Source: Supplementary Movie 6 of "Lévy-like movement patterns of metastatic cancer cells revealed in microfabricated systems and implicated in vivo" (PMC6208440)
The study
The authors film cancer cells of low and high metastatic potential (prostate, breast and mouse melanoma lines) moving on narrow adhesive lines, where motion is nearly one-dimensional, and analyse their paths statistically. The time a cell travels in one direction before reversing is its persistence time.

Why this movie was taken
It is the example for untreated B16-F0 mouse melanoma cells, the line of low metastatic potential (called non-metastatic), to be compared with B16-F1. Single panel, grayscale, transmitted light (the methods give phase contrast, 10x objective); no fluorescent marker is mentioned. The lighter horizontal band is a 20 µm wide track etched through gold to glass and coated with laminin or laminin 5 (which one is not stated here); the dark areas above and below are gold treated to prevent cell adhesion. No chemoattractant gradient. Frames 3 min apart, 260 frames, about 13 h. No printed clock or scale bar; the track width gives the scale.

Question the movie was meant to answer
How do these cells move along the track over many hours, how far do they go, and how often do they change direction?

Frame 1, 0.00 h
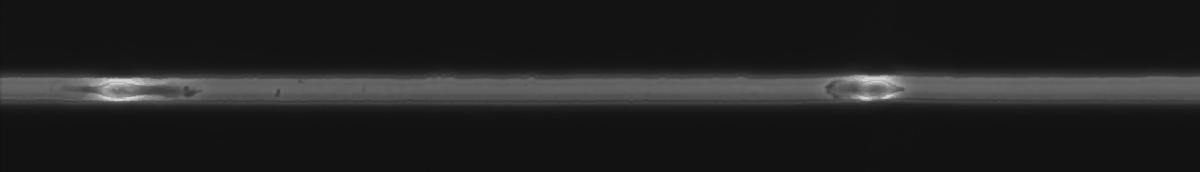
Two B16-F0 melanoma cells sit on a laminin-coated track whose treated gold borders resist adhesion, so each cell can only extend forward or backward. Cells of this kind normally crawl by pushing out an actin-filled lamellipodium under Rac control, gripping laminin through integrins, and pulling the rear in with actomyosin contraction. On a line, the two ends compete to be the front. Persistence time measures how long one end wins, and with no chemoattractant gradient, any reversal would have to come mainly from the cell's own polarity machinery or from meeting a neighbour.

Both cells are already attached and stretched along the track. One spans roughly 100 µm, with a thick, phase-bright body, a long process ending in a dark foot on the side of its neighbour and a shorter, fainter extension at the opposite end. This is probably a cell under tension between two adhesive ends, but a still frame cannot tell a leading process from a tail that has yet to retract. The other is compact, about 55 µm long, and its ends already differ: a broad lamella with a curved, dark rim faces its neighbour, while the far end tapers to a point. That shape suggests a front and a rear, though only movement can confirm it. About 400 µm of open track separates the cells' tips, so for now each should move independently.

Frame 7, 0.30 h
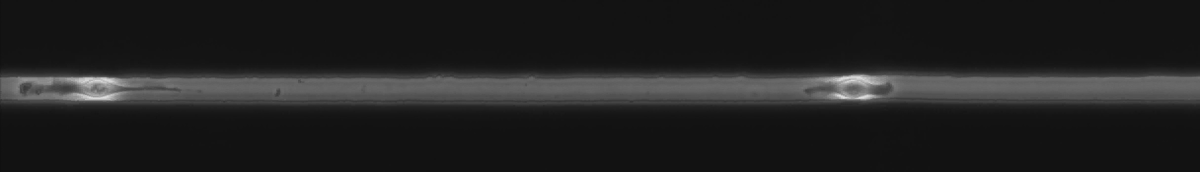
The longer cell is moving away from its neighbour. It spreads a broad, thin lamella on that side, probably Rac-driven actin growth, and its body follows by about 15 µm in 18 min. The process toward the neighbour, ambiguous in the first frame, now behaves as a tail. It thins to a thread and its terminal foot shrinks, while its tip barely moves, so some laminin grip persists and the cell stretches more than its rear releases. The new front later condenses into a dark, irregular tip, perhaps ruffling.

The compact cell moves the other way, behind the broad lamella it already had. Its tapered far end snaps in by about 15 µm within 3 min, probably by adhesion release and actomyosin contraction, and the body shifts roughly 15 µm toward its neighbour as the lamella narrows into a process. By 0.15 h a foot regrows at the retracted end and the body stalls, suggesting two rival fronts. This is a pause, not yet a reversal.

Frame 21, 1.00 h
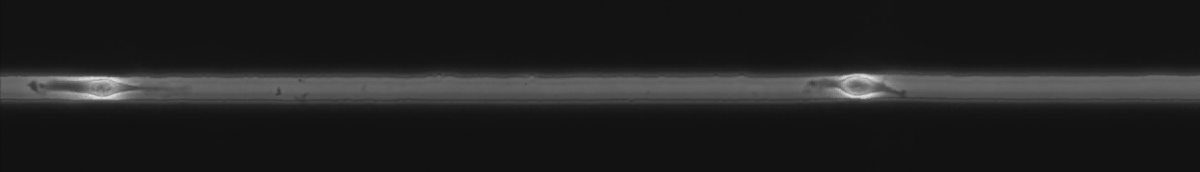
The longer cell reverses polarity twice in about 40 min. By 0.40 h its former tail spreads a broad, thin lamella toward the neighbour, while the old front thins to a stalk with its foot still attached. That foot releases by 0.55 h, its end recoiling about 35 µm, and the body follows the new front by only about 10 µm. By 0.75 h a faint lamella reopens at the opposite end while the neighbour-side process is still stretched out with a foot. The cell then repolarizes away and its body gives back roughly half the gain.

Both times a new lamella appears before the old end weakens, so rear release is unlikely to be the trigger. The second time the old end does not snap back: its foot shrinks and the process thins to a thread that stays near its old site. Rac-driven actin growth probably flares at one end as contractility or tension weakens the other.

The compact cell keeps both ends extended and its body wavers by under 10 µm, pulling in its neighbour-side process by 0.90 h and easing back. The cells' tips remain about 400 µm apart, so contact cannot explain these switches.

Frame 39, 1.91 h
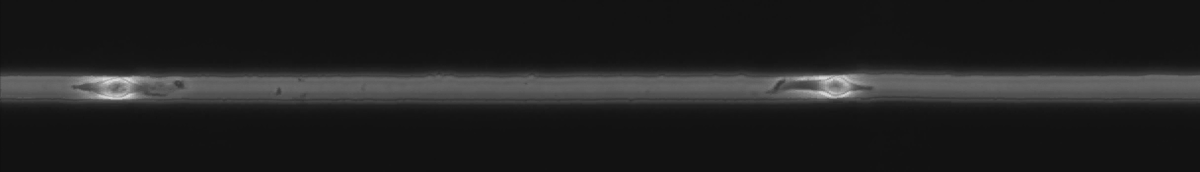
The longer cell's front keeps swapping ends. At 1.00 h a faint lamella is already opening toward the neighbour. By 1.15 h the opposite end has recoiled about 25 µm, and the body advances some 20 µm by 1.31 h. A pale lamella then fans out from the thread-like tail while the neighbour-side foot still holds. That foot releases by 1.61 h, recoiling about 40 µm, and the body gives back about 15 µm. By 1.76 h the cycle restarts toward the neighbour, and the old end snaps in by 1.91 h.

Protrusion again precedes release, and the full cycle takes roughly 0.7 h. In other melanoma lines, lamellipodia at opposite ends can oscillate out of phase, and models explain this by Rac-Rho antagonism coupled to matrix adhesion [PMC5436877]. That could apply here, but two or so cycles cannot tell a delayed-feedback oscillator from irregular switching. About 40 µm of body travel yields only some 10 µm of net movement.

The compact cell extends and trims both ends with smaller body excursions, then moves about 10 µm toward its neighbour after 1.76 h behind a widening foot. That may be a new run, but it is still short. The cells remain far apart.

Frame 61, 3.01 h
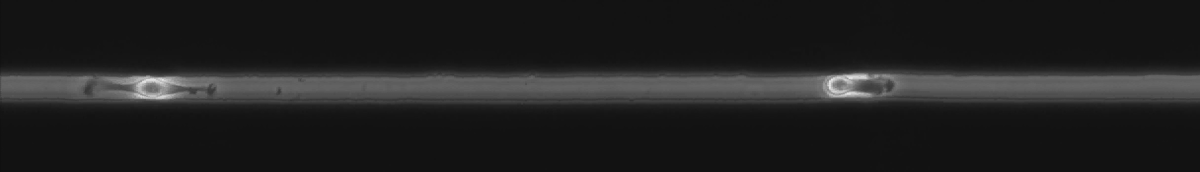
The compact cell joins the end-to-end switching, so the run toward its neighbour suggested at 1.91 h did not hold. It stretches to about 100 µm with a foot at each end while its body barely moves, as expected when opposing adhesions balance. Its far end gives way by 2.66 h and the body drifts about 13 µm toward its neighbour by 2.81 h, but the far end is already widening again. By 3.01 h the neighbour-side process has collapsed roughly 50 µm, leaving a bright, rounded rear behind a broad front facing away. The body has returned almost to its starting point. Stored tension and actomyosin contraction probably drove this fast recoil.

The longer cell completes another cycle: toward its neighbour until 2.11 h, back about 5 µm by 2.46 h, then forward nearly 20 µm. Its away-side lamella opens around 2.11 h and again by 3.01 h, so this cycle is nearer 0.9 h, weakening the case for a fixed clock. Unequal strokes yield about 25 µm net travel.

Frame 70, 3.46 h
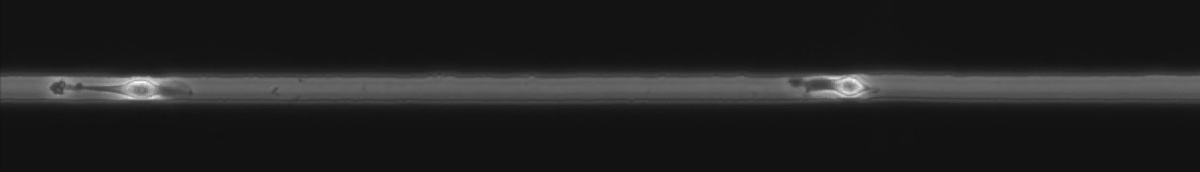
The compact cell's away-facing front lasts only minutes after the recoil at 3.01 h. The body first lurches about 13 µm away from its neighbour by 3.11 h, but the end that had just collapsed is already putting out a small process. By 3.21 h that process has a widened foot while the away end shortens, and the away end pulls in further by 3.41 h. The new front advances roughly 30 µm, but the body gives back only about 6 µm. Protrusion again precedes the opposite retraction, and the collapsed end evidently kept, or quickly regained, its capacity for actin growth and adhesion.

The longer cell makes a false start away from its neighbour: its lamella narrows at 3.16 h, then fans out again at 3.21 h. The neighbour-side end then shortens by about 25 µm by 3.36 h and the body moves some 9 µm away. The shortened end does not stay down: it puts out a thin process by 3.41 h and a pale lamella by 3.46 h, perhaps the next switch. With the cells' tips about 400 µm apart, internal polarity competition remains the likeliest cause.

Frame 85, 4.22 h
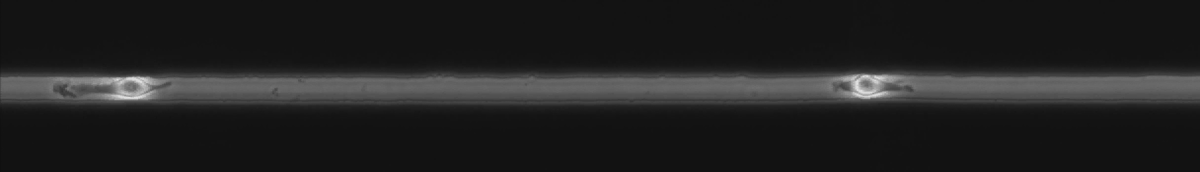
The compact cell completes a full reversal, while the longer cell attempts one and fails. The compact cell first follows its neighbour-side front by roughly 9 µm, but a forked foot opens at its away end by 3.61 h. The neighbour-side end still holds at 3.71 h, then pulls in about 30 µm by 3.97 h, and the body moves roughly 20 µm away from its neighbour by 4.12 h. The cell shortens and rounds as it moves, consistent with actomyosin contraction once laminin grip fails. By 4.22 h both ends bear small feet again and the run slows.

In the longer cell, the switch hinted at in the last note comes to little. Both ends shorten by 3.61-3.66 h, then regrow, stretching the cell to about 100 µm. A broad neighbour-side lamella at 3.97 h barely moves the body, probably because the thinned away end stays anchored. That lamella narrows and pulls in by 4.22 h as the away side broadens. Protrusion alone therefore does not commit these cells; the opposite adhesion probably must also yield.

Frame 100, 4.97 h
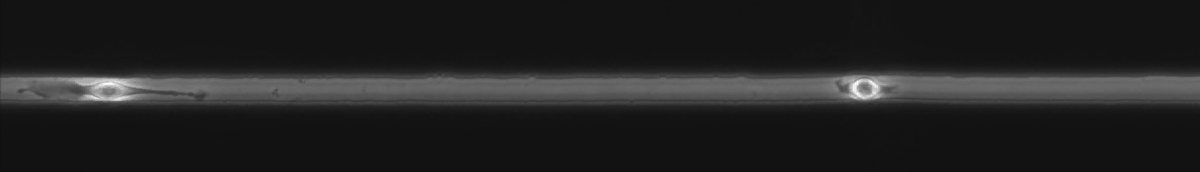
The longer cell turns its failed switch into a short run away from its neighbour, then locks into a tug-of-war. Its neighbour-side end releases by 4.32 h, recoiling roughly 25 µm, and the body moves about 20 µm away by 4.47 h. A pale lamella already reopens at the collapsed end. Both ends then grow outward, nearly doubling cell length to about 130 µm by 4.97 h, while the body barely moves. Actin assembly can evidently run at both ends, so any mutual inhibition is incomplete and opposing laminin grip probably holds the body. The away end is now a broad lamella and the other a thread, which may favour another move away.

The compact cell drifts about 6 µm away, then its away end recoils some 20 µm by 4.62 h and the body returns. Only a small neighbour-side foot thickens just beforehand, at 4.47 h, with no broad lamella, so a strong rival front does not seem to be required for release. By 4.97 h it is short and round with tiny feet, probably from weak grip or contraction; early mitotic rounding cannot be excluded.

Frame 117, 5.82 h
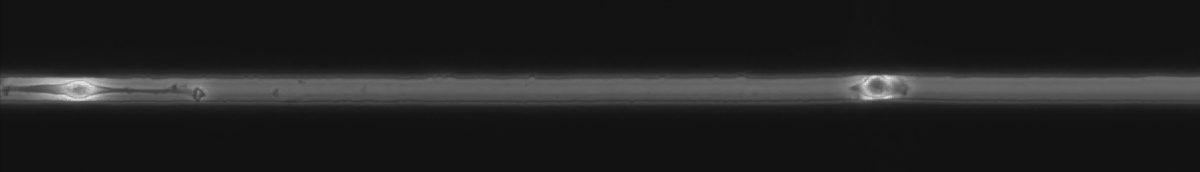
The longer cell resolves its tug-of-war in favour of the away side, as its broader lamella suggested, but soon rebuilds the same standoff. Its body creeps about 7 µm away by 5.27 h while the neighbour-side tail still holds and thins. The tail then recoils roughly 35 µm by 5.42 h, and the body keeps going, about 20 µm in all. Pulling from the front can therefore start before the rear lets go, though release probably frees most of the travel. The away tip also pulls back briefly at 5.42 h, as a dark lamella spreads from the collapsed end. By 5.82 h both ends are long again and the body has slowed, with the away tip at the edge of view.

The compact cell stays short and drifts about 10 µm away from its neighbour behind small, changing feet. It has not divided and keeps protruding, which weakens the mitotic reading; poor grip or sustained contraction fits better. Its away-side foot is widening by 5.82 h.

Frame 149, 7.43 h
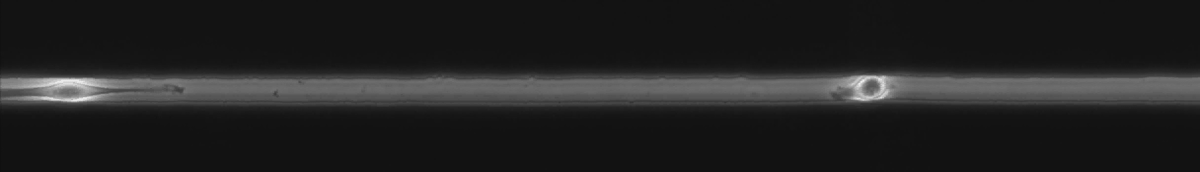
The longer cell breaks its standoff briefly toward its neighbour, then reverses. By 6.07 h its away end has recoiled at least 30 µm, but the body gains only about 7 µm. That end regrows nearly as far by 6.37 h as a broad, ragged lamella, so losing grip does not disable actin assembly there. The body then moves about 14 µm away by 7.43 h. More than half of that comes before 6.88 h, while the neighbour-side tip still holds, again suggesting that the front pulls first. The tail fans into a pale lamella as it shortens by 7.18 h, then narrows, so this rival front fails. The body ends visibly elongated, probably under tension; its away tip is out of view.

The compact cell's widening away-side foot produced no lasting run. Its body sways within about 10 µm between small feet, and the away foot collapses by 7.43 h, leaving the neighbour-side foot dominant. Still undivided after more than two hours, it makes mitotic rounding unlikely.

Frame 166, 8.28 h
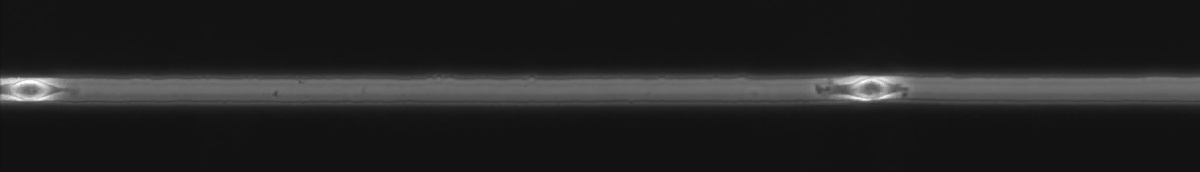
The longer cell again breaks its standoff away from its neighbour, this time with most of the travel following rear release. Its body creeps only about 3 µm by 7.83 h, while the neighbour-side tail detaches from its old foot site and draws in slightly. The tail then shortens by nearly 70 µm by 8.28 h and the body moves more than 20 µm away, becoming shorter and rounder. Failing laminin grip plus actomyosin contraction probably explains this, but the away tip is out of view, so the front's pull cannot be judged. A faint patch at the collapsed tail may be a new lamella.

The compact cell reverses again: its dominant neighbour-side foot shrinks as an away-side lamella opens from 7.58 h, and the body moves about 10 µm away by 7.83 h. A neighbour-side foot has regrown by 7.98 h, the away end shortens, and the body returns about 8 µm. Stretched to about 65 µm between two feet, it has evidently regained grip, so its compact state was reversible.

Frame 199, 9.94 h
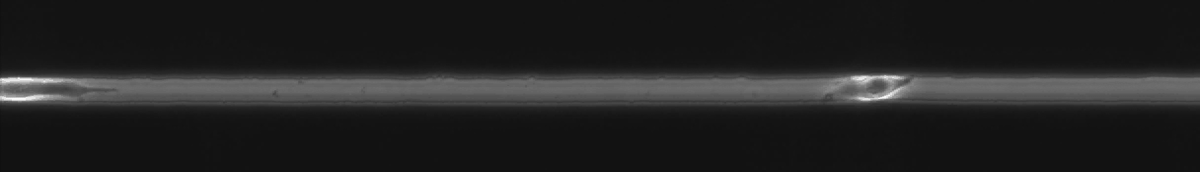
The compact cell now oscillates clearly. Its neighbour-side end collapses about 25 µm by 8.53 h and again by 9.39 h, so one cycle takes roughly 0.9 h, close to the longer cell's earlier cycles. Between collapses, a pale neighbour-side lamella reopens at 8.83 h while the away end is still extended; that end then shortens and the body returns about 12 µm by 9.14 h. The same order follows at 9.14-9.39 h and 9.64-9.94 h, so a new protrusion usually precedes release of the opposite end. This fits delayed competition between Rac-driven fronts and contractile rears, though the timing stays approximate. Net body travel is only a few micrometres.

The longer cell confirms that its collapsed end was recovering, regrowing a thin neighbour-side process about 50 µm by 9.39 h. Its body nevertheless moves some 9 µm away by 8.53 h, then stalls. The process's forked, irregular tip draws back over 20 µm by 9.94 h, probably because it gripped laminin poorly or the unseen away end held.

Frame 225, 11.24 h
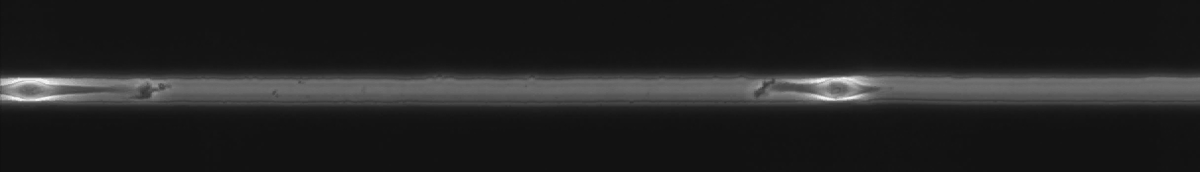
The compact cell breaks out of its oscillation into its longest run so far, its body moving almost 30 µm toward its neighbour without a clear reversal in 1.3 h. The roughly 0.9 h cycle I described at 9.94 h was therefore not a fixed clock. A dark neighbour-side foot forms by 10.14 h while the away end is still extended; that end then recoils nearly 20 µm by 10.39 h. The new front advances about 50 µm by 11.04 h with a shifting, irregular tip, probably ruffling. A small away-side foot regrows but shrinks by 11.24 h, so this rival front fails. Sustained Rac activity and firmer laminin grip in front could explain the persistence.

The longer cell regrows its neighbour-side process by nearly 40 µm by 10.59 h, but its body creeps only about 10 µm that way, perhaps restrained by its unseen away end. Both cells now approach, but their tips remain roughly 400 µm apart, making direct contact an unlikely cue.

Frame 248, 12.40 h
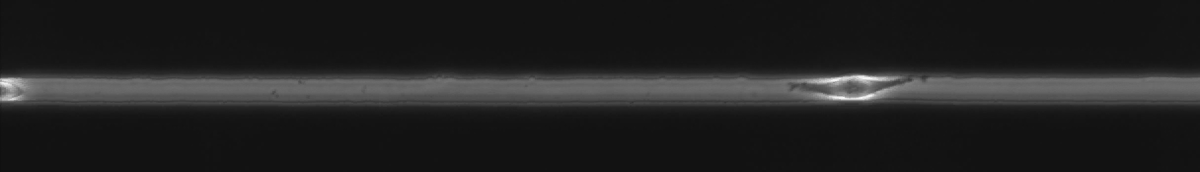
Both cells reverse and now move apart. The compact cell's longest run ends as its shrinking away-side foot reopens by 11.44 h, so that rival front had not failed for good. The neighbour-side process still lengthens nearly 20 µm by 11.64 h, but it thins to a thread and pulls no body with it. It then recoils about 50 µm by 12.00 h, and the body moves roughly 12 µm away by 12.20 h. Protrusion again precedes release. Both ends have regrown by 12.40 h, so the contest reopens.

The longer cell creeps about 7 µm away by 11.85 h while its neighbour-side tip barely yields and a lamella spreads briefly at the process's base. That tail then shortens by roughly 90 µm between 12.00 and 12.40 h as the body slides away, largely out of view. Laminin grip probably failed, freeing stored tension and actomyosin contraction. The tips stayed some 370 µm or more apart, so contact cannot explain either reversal.

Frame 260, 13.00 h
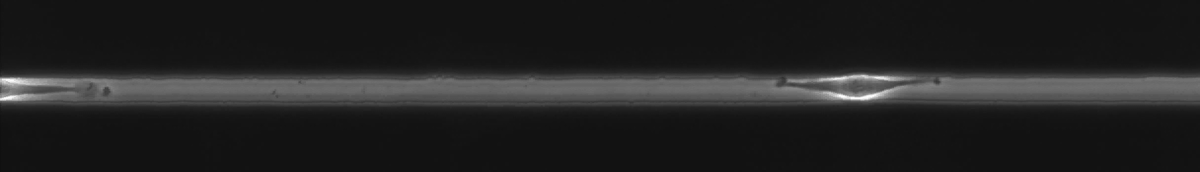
The longer cell rebuilds its collapsed end almost at once, so the large recoil left actin assembly and polarity there intact. A thin spike appears by 12.50 h and a broad, pale lamella with a dark, probably ruffling rim by 12.60 h; the front advances roughly 55 µm by 12.70 h. It then slows sharply, while its tip narrows and changes shape, perhaps because laminin grip or tension from the unseen end limits it. With most of the body out of view, a new reversal cannot be confirmed.

The compact cell's reopened contest ends in a standoff. Both ends extend small, shifting feet, stretching the cell by about 30 µm to about 120 µm at 12.95 h, yet the body drifts only some 3 µm away from its neighbour. The neighbour-side tip eases back slightly by 13.00 h, without a clear release. Opposing grip again probably cancels traction, so the movie closes with polarity undecided and the tips about 440 µm apart. Across the 13 h, repeated end-switching has turned vigorous protrusion into mostly short runs.

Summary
Two B16-F0 cells remain apart on a line where each can polarize only forward or backward. Actin-rich lamellae probably open under Rac control, grip laminin and compete, while adhesion failure and actomyosin contraction snap back the losing end. The longer cell swaps fronts every 0.3-0.5 h until about 3 h, stretches to about 130 µm at 4.97 h, then drifts away from its neighbour in creeping and tail-release steps, its body largely out of view by 12.40 h. The compact cell spreads, collapses one end at 3.01 h, stays short and rounded from about 4.97 to 7.4 h, oscillates from 8.5 to 9.9 h, makes its own longest run until 11.24 h, then reverses and ends in a stretched standoff at 13.00 h. Neither cell visibly divides. Their tips stay about 350 µm or more apart, so contact is an unlikely cause of the reversals. Distances rest on the 20 µm track, whose blurred edges leave them uncertain by roughly a fifth.

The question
The movie answers partly. Both cells move by short runs, mostly 5-30 µm and 0.3-1 h, broken by reversals and standoffs. The compact cell's body turns back about 15 times if swings of 6 µm or more are counted, and about half as often at 8 µm; it covers over 200 µm of path yet ends only about 12 µm nearer its neighbour. The longest run belongs to the longer cell, 45-50 µm away from its neighbour in about 2.4 h with pauses but no clear reversal (6.12-8.53 h); the compact cell's best is almost 30 µm in about 1.3 h (9.94-11.24 h). The longer cell's body first gains about 20 µm toward its neighbour (3.01 h), passes back beyond its start by 4.97 h and is about 65 µm away by 9.94 h; near the end its body leaves the view. In the companion B16-F1 movie, one cell travels roughly 550 µm in one direction in about 10 h. Two cells here, one partly lost, and one there cannot give persistence-time distributions or prove a difference between the lines.

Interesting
A new lamella usually opens before the opposite end releases (0.40-0.55, 1.31-1.61 and 11.44-12.00 h), although at 4.47-4.62 h only a small foot thickens before the compact cell's release. Membrane tension or Rac-Rho antagonism may couple the ends. The order is fairly sure, the mechanism a guess. Photoactivating Rac at one end, with RhoA and tension reporters, would test it.

Collapsed ends rebuild within minutes (3.01-3.11 and 12.40-12.60 h), so losing grip apparently does not silence protrusion there. I am confident of the regrowth; retained polarity or adhesion components could explain it. Imaging actin and paxillin through a recoil, or severing one end by laser, would test this.

Both cells show spells of cycling at roughly 0.7-0.9 h (1.0-3.0 and 8.5-9.9 h), which later break down. The compact cell's spell is more regular than persistent random movement would usually give, but the longer cell's is not, and each holds only a few cycles, so confidence is low. Out-of-phase lamellipodia at opposite ends are known in other melanoma lines, where ROCK inhibition makes them rarer [PMC5436877]. Autocorrelating many tracks, with graded myosin or ROCK inhibition or laminin density, would distinguish a noisy delayed-feedback oscillator from chance.

